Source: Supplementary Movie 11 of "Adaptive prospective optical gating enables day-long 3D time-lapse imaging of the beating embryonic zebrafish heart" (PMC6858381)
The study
The authors develop a light sheet method that uses brightfield images of the beating heart to trigger each fluorescence image at one chosen phase of the heartbeat, so the beat itself is not seen. They apply it to live embryos to follow heart development and the response to injury.

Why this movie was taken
To follow individual heart muscle cells (cardiomyocytes) in an uninjured heart while the ventricle wall matures. The embryo carries two transgenes: myl7:h2b-GFP marks cardiomyocyte nuclei (green) and myl7:mKate-CAAX marks cardiomyocyte membranes (magenta, strongest in the ventricle). It is a single panel. The matching figure describes maximum intensity projections at about 72–96 hours post-fertilisation, with 140 planes 1 µm apart and one stack every 5 min. A correction for gradual photobleaching was applied. The printed clock reaches 20h 0m at the end; the first frame has none. The scale bar is unlabelled in the frames, probably 30 µm as in the figure. No separate caption was available, so these details come from the matching figure and methods.

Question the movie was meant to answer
How do individual cardiomyocytes and their nuclei behave in the ventricle over this period of development?

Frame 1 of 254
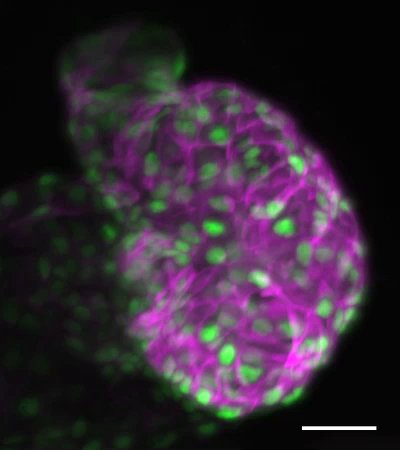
The ventricle of a roughly three-day-old zebrafish heart is pumping throughout this movie, but gating freezes it at one phase of the beat, so any movement left should reflect slow remodelling. Its wall begins as a thin sheet of coupled cardiomyocytes. From other work, some of these cells leave the outer compact layer under Nrg2a–Erbb2 signalling and build trabeculae, inner muscular ridges that add contractile mass, while others divide and enlarge the wall. The movie asks which cells move, divide or change shape.

At the start, the ventricle is already a densely populated, rounded chamber. H2B-GFP shows mostly smooth, oval interphase nuclei, and I see no convincing mitotic figure. mKate-CAAX outlines broad cells in places and converges elsewhere into thick, branching strands, especially toward the lower outer wall; these are probably early trabeculae, although the projection stacks wall layers and can mimic ridges. Nuclear brightness varies widely between neighbours, which could reflect transgene expression, chromatin content or depth, so it does not identify cycling cells. The dimmer, sparsely outlined chamber beside the ventricle is probably the atrium, and the rounded extension at its upper end probably the outflow tract.

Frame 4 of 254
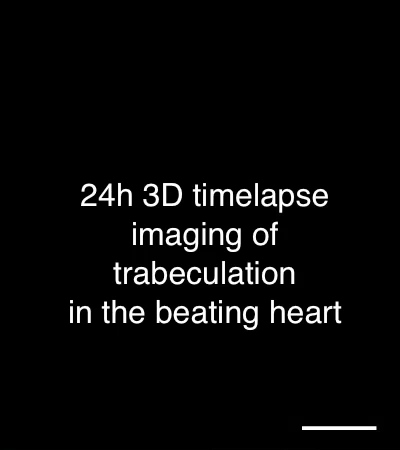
The heart itself shows no change here: the ventricle's nuclei and membranes are the same up to the point where a title card replaces the tissue, so the disappearance of both markers has no biological meaning. The card names the process being followed, trabeculation, which fits the earlier reading that some cardiomyocytes may be reorganising into inner ridges, but it does not show that the thick mKate-CAAX strands are trabeculae. Testing that will require following whether the strands thicken, branch or gain cells while the outer wall stays continuous.

The card says 24 h, whereas the printed clock ends at 20 h, so rates of growth, division or cell rearrangement should be read from the clock.

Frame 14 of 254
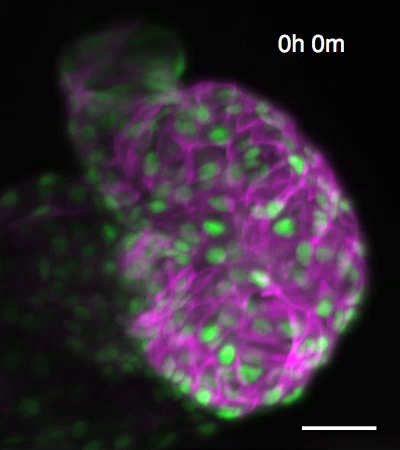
The ventricle at 0h 0m is the usable baseline, and its wall is already more than a simple sheet, so trabeculation has probably begun. Large, round-to-oval H2B-GFP nuclei sit within broad mKate-CAAX outlines, as expected for flattened outer-layer cardiomyocytes seen face-on. Near the lower outer wall, membranes gather into a thick, forked strand with several nuclei overlapping it. That fits cardiomyocytes bundled into an inner ridge, which would add contractile muscle while the outer layer keeps the chamber closed, but projected membranes from both walls could look similar.

Cells toward the atrial side are narrower and lie parallel, possibly because they align with local strain or are viewed obliquely where the wall curves. Closely spaced small nuclei there could be recent sisters or simply neighbours at different depths; I see no clear metaphase plate or separating chromosomes. With only a title card before it, this frame cannot show growth, migration or division.

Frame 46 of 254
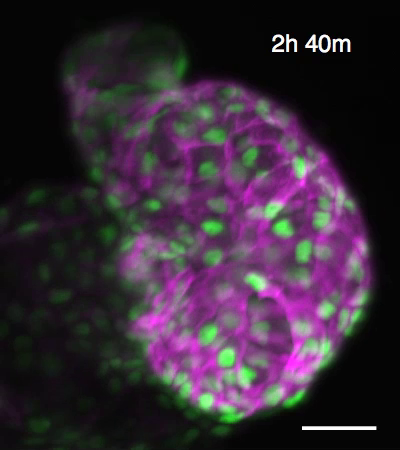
The inner face of the lower ventricle appears to be remodelling while most of the wall stays put. The mKate-CAAX strand loses its outer fork during roughly the first hour, then persists as a single smooth arch beside a darker, better defined gap. Cardiomyocytes in a ridge are probably consolidating their contacts, or shifting around a recess of the lumen, which would place muscle across the chamber without closing it to blood. A dim nucleus near the fork ends up just outside the arch, so cells and membranes have shifted relative to each other. A small change in depth or wall tilt in the projection could also produce this, so a cell leaving the outer layer is not shown.

Elsewhere neighbouring nuclei largely keep their order and the ventricle barely changes outline, indicating little cell mixing or growth in 2 h 40 min. One outer-wall nucleus briefly looks notched but is oval again soon after, and I see no convincing division.

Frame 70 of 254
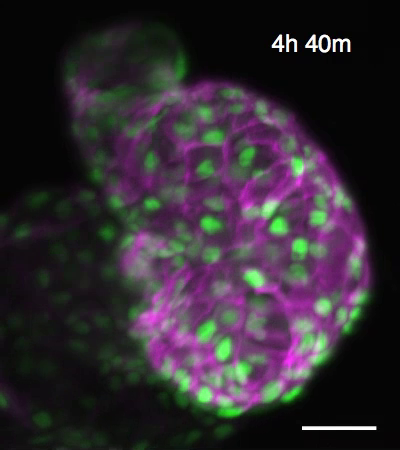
The ventricle wall keeps nearly all its cell neighbours over these two hours, while the inner ridge is slowly reshaped. The arch persists, but its mKate-CAAX strand becomes thinner and more angular near the top, where a band running toward the outer wall now meets it more clearly. Cardiomyocytes in the ridge are probably adjusting their contacts and tension, keeping the muscle connected as it contracts. A slight tilt of the wall in the projection could also explain this.

Nuclei in the lower wall shift slightly toward the ventricle's middle, more than those near the outflow end, and one beside the gap narrows. Their shared direction suggests gentle deformation or turning of the chamber, or drift in the gated beat phase, rather than migration of single cells.

One tall outer-wall nucleus becomes a compact, bright body with a dim lower part by 4 h 40 min. Overlapping nuclei moving apart in projection or early mitosis could produce this, but no separating sister chromosomes are visible.

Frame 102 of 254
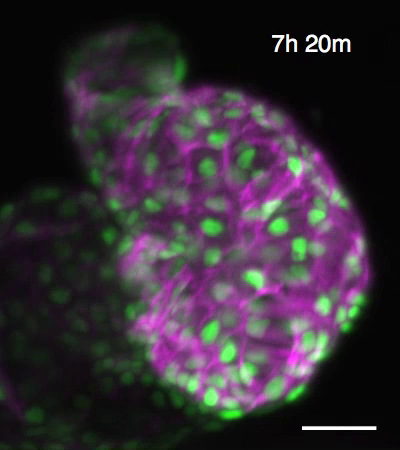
The inner ridge is the one part of the ventricle still visibly reorganising, and its contour is loosening rather than thickening. The mKate-CAAX arch stays continuous until about 6 h 25 min, then its side facing the outer wall becomes faint and broken by 7 h 20 min, while the short strand beside the bright nucleus persists. Cardiomyocytes there may be spreading their contacts or turning the ridge edge-on to face-on. However, the dark recess remains and nearby nuclei look slightly softer, so a small depth or tilt change could explain the fading without loss of a muscle connection.

Nuclei on the lower, atrial-facing wall shift slightly toward the outer wall as a group, while those along the outer wall barely move. Neighbours keep their order, so slight chamber deformation or beat-phase drift fits better than cell migration.

The two-part outer-wall nucleus I flagged as possible early mitosis stays two-part for 2 h 40 min without separating chromosomes, so overlapping or lobed nuclei are likelier. I see no clear division.

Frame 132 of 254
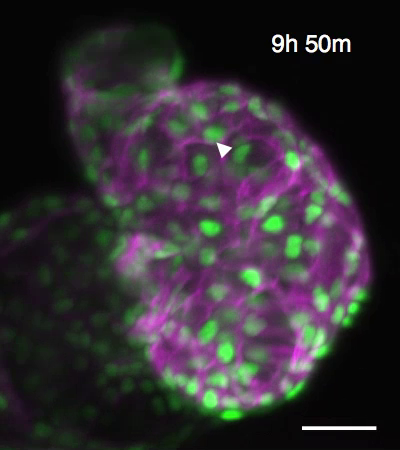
A cardiomyocyte in the lower outer wall divides, the first clear mitosis in this movie. Its nucleus is large, pale and oval until about 8 h 35 min, as expected before division, then its H2B-GFP condenses into a small, bright body by 9 h 0 min. By 9 h 25 min two compact bodies have separated along the wall, and by 9 h 50 min they are farther apart and dimmer, consistent with sister chromatin decondensing. Division along the wall would add a cell to the outer layer without pushing one inward. From other work, dividing cardiomyocytes partly dismantle their sarcomeres, and here neighbours keep their positions while the chamber holds its shape. The mKate-CAAX outlines are too crowded to show cytokinesis, so a binucleate cell remains possible.

The authors' arrowhead now marks an upper-wall nucleus that is still oval, perhaps the next to divide. The two-part nucleus remains unresolved without separating, further weakening the mitosis reading. The inner ridge changes little.

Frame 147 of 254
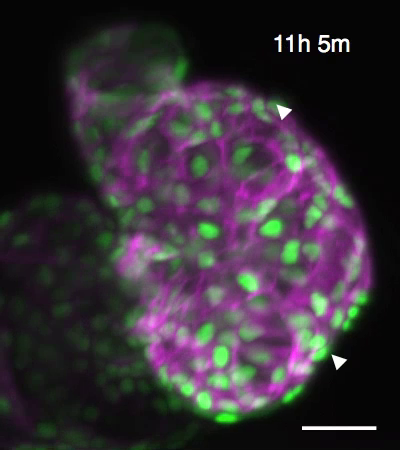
A second cardiomyocyte divides, this time in the upper wall: the arrowed nucleus I suspected was next. Its H2B-GFP shrinks from an oval to a compact body by 10h 5m, then a narrow bar from 10h 10m to 10h 30m, as expected for chromosomes lined up at metaphase and seen edge-on. At 10h 35m two small bodies lie on either side of the bar's position, so the spindle has pulled the sisters apart within a single five-minute step. They are larger and softer by 11h 5m, consistent with nuclei reforming. Their side-by-side placement probably means both stay in the same wall layer, though the projection hides depth, and cytokinesis is not resolved.

Neighbours hold their order, so the beating wall absorbs the division locally. Two outer-edge nuclei are now arrowed, and both look as if they are entering mitosis. The upper one shrinks from a large, pale nucleus at 10h 45m to a smaller, brighter body by 11h 0m. At the lower site, the nucleus just inside a flat edge nucleus turns from elongated to round and bright by 11h 0m; neither has separated. The two-part nucleus still does not split.

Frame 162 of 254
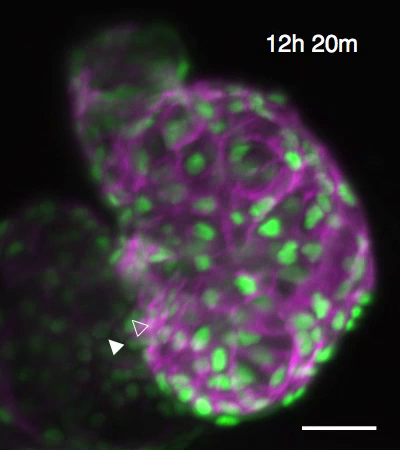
Two more cardiomyocytes clearly divide in this interval, one in the middle of the ventricle wall. Its H2B-GFP condenses from a dim oval from 11h 20m, forms a bar by 11h 35m and holds it to 12h 0m, consistent with a metaphase plate seen edge-on. At 12h 5m two parallel bodies lie either side of it, and by 12h 20m they are well apart, one beside a long neighbouring nucleus. Cohesin cleavage and spindle pulling probably drive this last step, which takes five minutes or less after about 25 minutes at the plate.

At the lower outer edge, the rounded nucleus lying just inside a flat edge nucleus becomes a bright bar parallel to the wall by 11h 20m. At 11h 30m it splits across the wall: one small body moves inward and its sister merges in projection with the flat edge nucleus. A division in this direction could feed a trabecula, though the projection cannot confirm which layer each daughter enters. The upper arrowed nucleus probably divides too: it holds a flat bar along the edge until about 11h 45m, then parts at about 11h 55m, one half spreading again by 12h 20m and the other lost against a lobed neighbour. A hollow arrowhead marks a nucleus on the atrial-facing edge that brightens and dims without splitting. Elsewhere neighbours keep their order, so these divisions cluster in time but stay local.

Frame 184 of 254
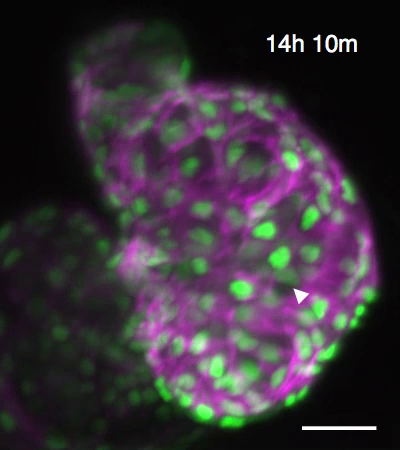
The ventricle passes through a quiet spell, with no clear division in its wall, but a cardiomyocyte in the neighbouring atrium probably divides. The arrowhead points into the dim chamber beside the ventricle, where a pale nucleus shrinks and brightens between 12h 45m and 13h 5m. At 13h 10m two small bodies lie about 5 µm apart in its place, assuming the 30 µm scale, and they fade over the next half hour as chromatin decondenses. Cell addition is therefore probably not confined to the trabeculating ventricle. The atrial signal is weak, so the stages are less certain than in the ventricle.

The daughters of the mid-wall division leave mitosis: their small, bright bodies become larger, paler nuclei close to where they separated, adding nuclei without disrupting the wall. A lobed nucleus in the outer half of the wall smooths into a rounded one, more likely deforming or separating from an overlapping neighbour than dividing. The new arrowhead points to a large, pale nucleus beside the small dark recess. The first dividing cell looked like this beforehand, so it may be about to enter mitosis.

Mid-wall nuclei shift together by about 3 µm toward the atrium, again favouring chamber deformation or gating drift over migration. The lower ridge persists largely unchanged.

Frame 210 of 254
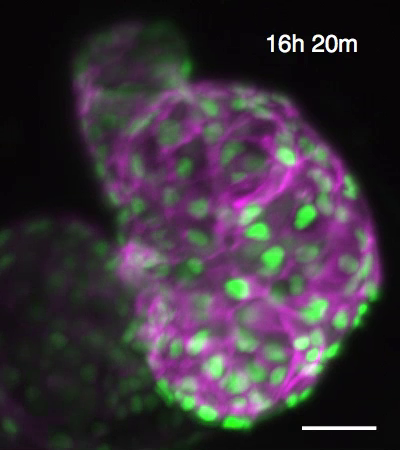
Three more cardiomyocytes divide, ending the quiet spell. The pale mid-wall nucleus beside the recess, suspected last time, condenses to a short bar by 14h 30m and becomes two parallel bars at 14h 55m, consistent with anaphase. One sister stays visible, growing larger and dimmer by 16h 20m as its chromatin decondenses; the other tucks against a bright neighbour, so its fate is unclear.

The second lies just inside a flat, bright nucleus at the arrowed bottom edge. Its H2B-GFP brightens from 15h 10m and forms a bar parallel to the edge by 15h 40m. At 15h 50m to 16h 0m it splits across the wall, one body staying inside and dimming while the other comes to lie at the end of the edge nucleus, which itself does not divide.

The third lies beside the lower mKate-CAAX strand. It becomes compact and bright by 15h 35m, a tilted bar at 16h 0m, and by 16h 15m two bodies about 7 µm apart, assuming the 30 µm scale. They too separate toward and away from the outer edge, so both edge divisions could place a cell deeper, perhaps feeding a ridge, but projection hides depth. Surrounding cells keep their order. A thin membrane branch leading from the strand toward mid-wall becomes clearer, either rearranged contacts or a depth change.

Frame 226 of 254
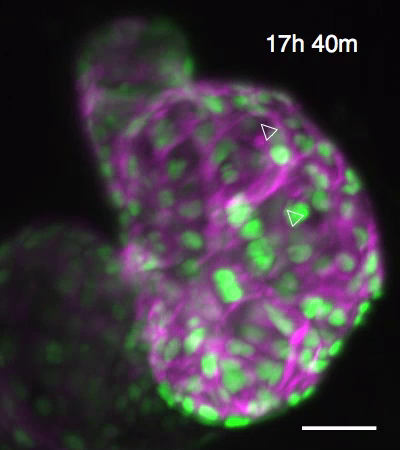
A newly divided cardiomyocyte is now the most mobile cell in the ventricle, apparently respreading after mitosis. The daughter beside the lower strand that was nearer mid-wall starts moving soon after separation, staying rounded past the strand until about 16h 55m. It then becomes spindle-shaped and keeps sliding toward mid-wall. Its H2B-GFP shifts roughly 12 µm in all between 16h 20m and 17h 40m, assuming the 30 µm scale, a little over half of it after 17h 0m, while nuclei on the outer-edge side barely move. Its sister probably stays near the edge as a larger, dimmer nucleus. The stretched shape suggests that the cell is pulling itself along the wall or into a ridge, but projection hides depth, so delamination is not shown.

The mKate-CAAX strand meanwhile thickens and brightens where the cell passed, perhaps as neighbours draw together and renew contacts.

At 17h 40m several mid-wall nuclei look doubled at once; a beat-phase mismatch within the stack fits better than synchronous mitosis. The bright nucleus beneath the upper strand, overlapped by a hollow arrowhead, looks lobed at 17h 15m for the same reason: it is whole again five minutes later, so it has not divided.

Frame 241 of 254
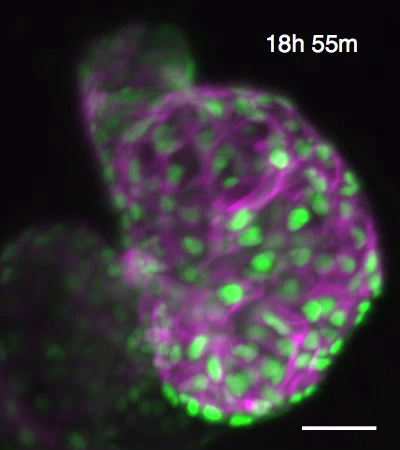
The ventricle enters another quiet spell: I see no cardiomyocyte condense its chromatin or separate sister chromosomes in these 75 minutes, again fitting scattered, unsynchronised proliferation. The recently divided daughter that slid toward mid-wall has nearly stopped. Its nucleus moves only about another 2 µm, assuming the 30 µm scale, but stays long and narrow, so the cell is probably held stretched between neighbours or along a ridge after a brief burst of respreading. The mKate-CAAX strand beside it narrows again, so the earlier thickening was probably transient crowding or membrane overlap as the cell passed, rather than lasting ridge growth.

The doubled mid-wall nuclei are single again at 17h 45m, and two of them double once more at 18h 25m for a single stack, supporting the beat-phase mismatch. The nucleus under the lower hollow arrowhead looks ragged in that same stack but is otherwise one smooth oval, so it has not divided. Most nuclei shift together by 1–2 µm away from the outflow end, again as a group. Near the outer wall, a lobed nuclear cluster resolves into two bodies by 18h 55m, but without prior condensation, overlapping neighbours shifting apart are likelier than mitosis. The upper ridge and most neighbour positions persist.

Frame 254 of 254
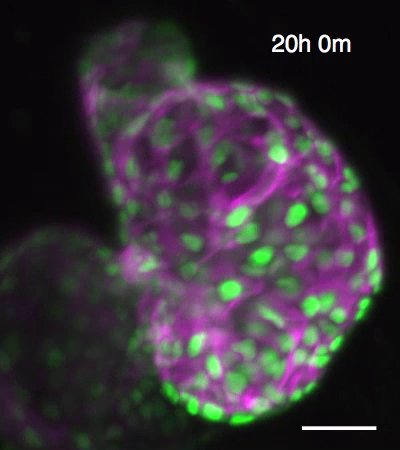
The ventricle ends the recording in interphase: I see no cardiomyocyte condense or separate its chromosomes in this last 65 minutes. The daughter that slid past the lower strand stays put with a long, narrow nucleus, so its stretched shape outlasts the move by over two hours, which fits a cell held taut between neighbours or along a ridge. Beside it the mKate-CAAX strand keeps its width, and the upper ridge and recess persist.

Nuclei across the ventricle shift together by about 1–2 µm toward the outflow end, earlier in the upper wall than in the middle. This largely undoes the opposite shift of the previous interval, suggesting a small change in gated phase or chamber shape rather than migration. Striped outer-edge nuclei at 19h 50m are whole again at 20h 0m, so they mark a beat-phase mismatch.

Across 20 hours, the movie shows at least seven clear mitoses in the ventricle, one more that is probable, and one probable mitosis in the atrium. All are scattered and unsynchronised after about 8h 40m, in a wall whose cells otherwise largely keep their neighbours. Ridge remodelling is visible, and three divisions run across the wall in projection, but no cell is convincingly seen delaminating to build a trabecula.

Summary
The ventricle keeps pumping while its coupled cardiomyocytes divide and reshape the muscle. Its wall was already crowded and partly ridged at the 0h 0m baseline. For more than eight hours it showed no clear division, while the lower mKate-CAAX arch lost its outer fork by about 1h 20m and faded on its outer side by 7h 20m. Between 8h 40m and 16h 15m, at least seven ventricular cardiomyocytes passed through chromatin condensation and sister separation, an eighth probably did so at the upper outer edge (about 11h 55m), and one atrial cell probably divided at 13h 10m. One daughter then moved about 12 µm between 16h 20m and 17h 40m and remained stretched. I saw no clear division afterwards.

Seen end to end, the upper strand becomes a smoother, thicker band beside dark spaces by 16h 20m and persists to 20h. This fits ridge consolidation, although depth and bleaching correction limit that reading. Several mid-wall nuclei shifted roughly 10–18 µm toward the atrium in total, while the outer wall moved outward by about 7 µm, mostly between 10h and 17h, so the ventricle also enlarged in projection.

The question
The movie answers this partly. Cardiomyocytes mostly keep their neighbours, and nuclei spend most of the time in interphase. Divisions are scattered: a cell's H2B-GFP condenses, forms a bar for about 20–25 minutes in the best-sampled cases, separates within one five-minute step, then decondenses. The evidence lies in the intervals ending at frames 132 (separating at 9h 20m), 147 (10h 35m), 162 (11h 30m and 12h 5m, probably 11h 55m), 184 (atrium, 13h 10m) and 210 (14h 55m, 15h 50m and 16h 10m). This rate is low but plausible: from other work, at 3–5 days no fixed ventricle had more than one cardiomyocyte in M phase, and about ten or fewer were estimated to divide per day [PMC7819464]. Frame 226 shows the mobile daughter. Cytokinesis, cell volume and layer changes remain unresolved because membranes from different depths overlap in projection, so delamination into trabeculae is not shown.

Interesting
1. Three divisions near the outer edge (11h 30m, 15h 50m and 16h 10m) separated across the wall in projection, one sister inward and one toward the edge. After the third, the inner daughter moved and stayed elongated while its sister stayed near the edge. Such divisions may let a daughter enter a ridge. I am confident of the directions and movement in projection but not of entry. Tracking the original 3D stacks, with and without Erbb2 inhibition, would test this.

2. Mid-wall nuclei travelled together toward the atrium while the outer wall moved the other way. Slow turning of an enlarging ventricle fits better than migration; I am moderately sure. Shared 1–2 µm shifts that reverse between intervals look like gating drift instead. 3D registration against the valve and outflow tract, with several fixed beat phases, would separate these.

3. All clear mitoses fell in the middle eight hours. This could be a proliferative window, chance, or a late effect of light exposure; my confidence is low. Counting divisions in many hearts, including embryos imaged briefly and fixed for phospho-histone H3, would distinguish these.

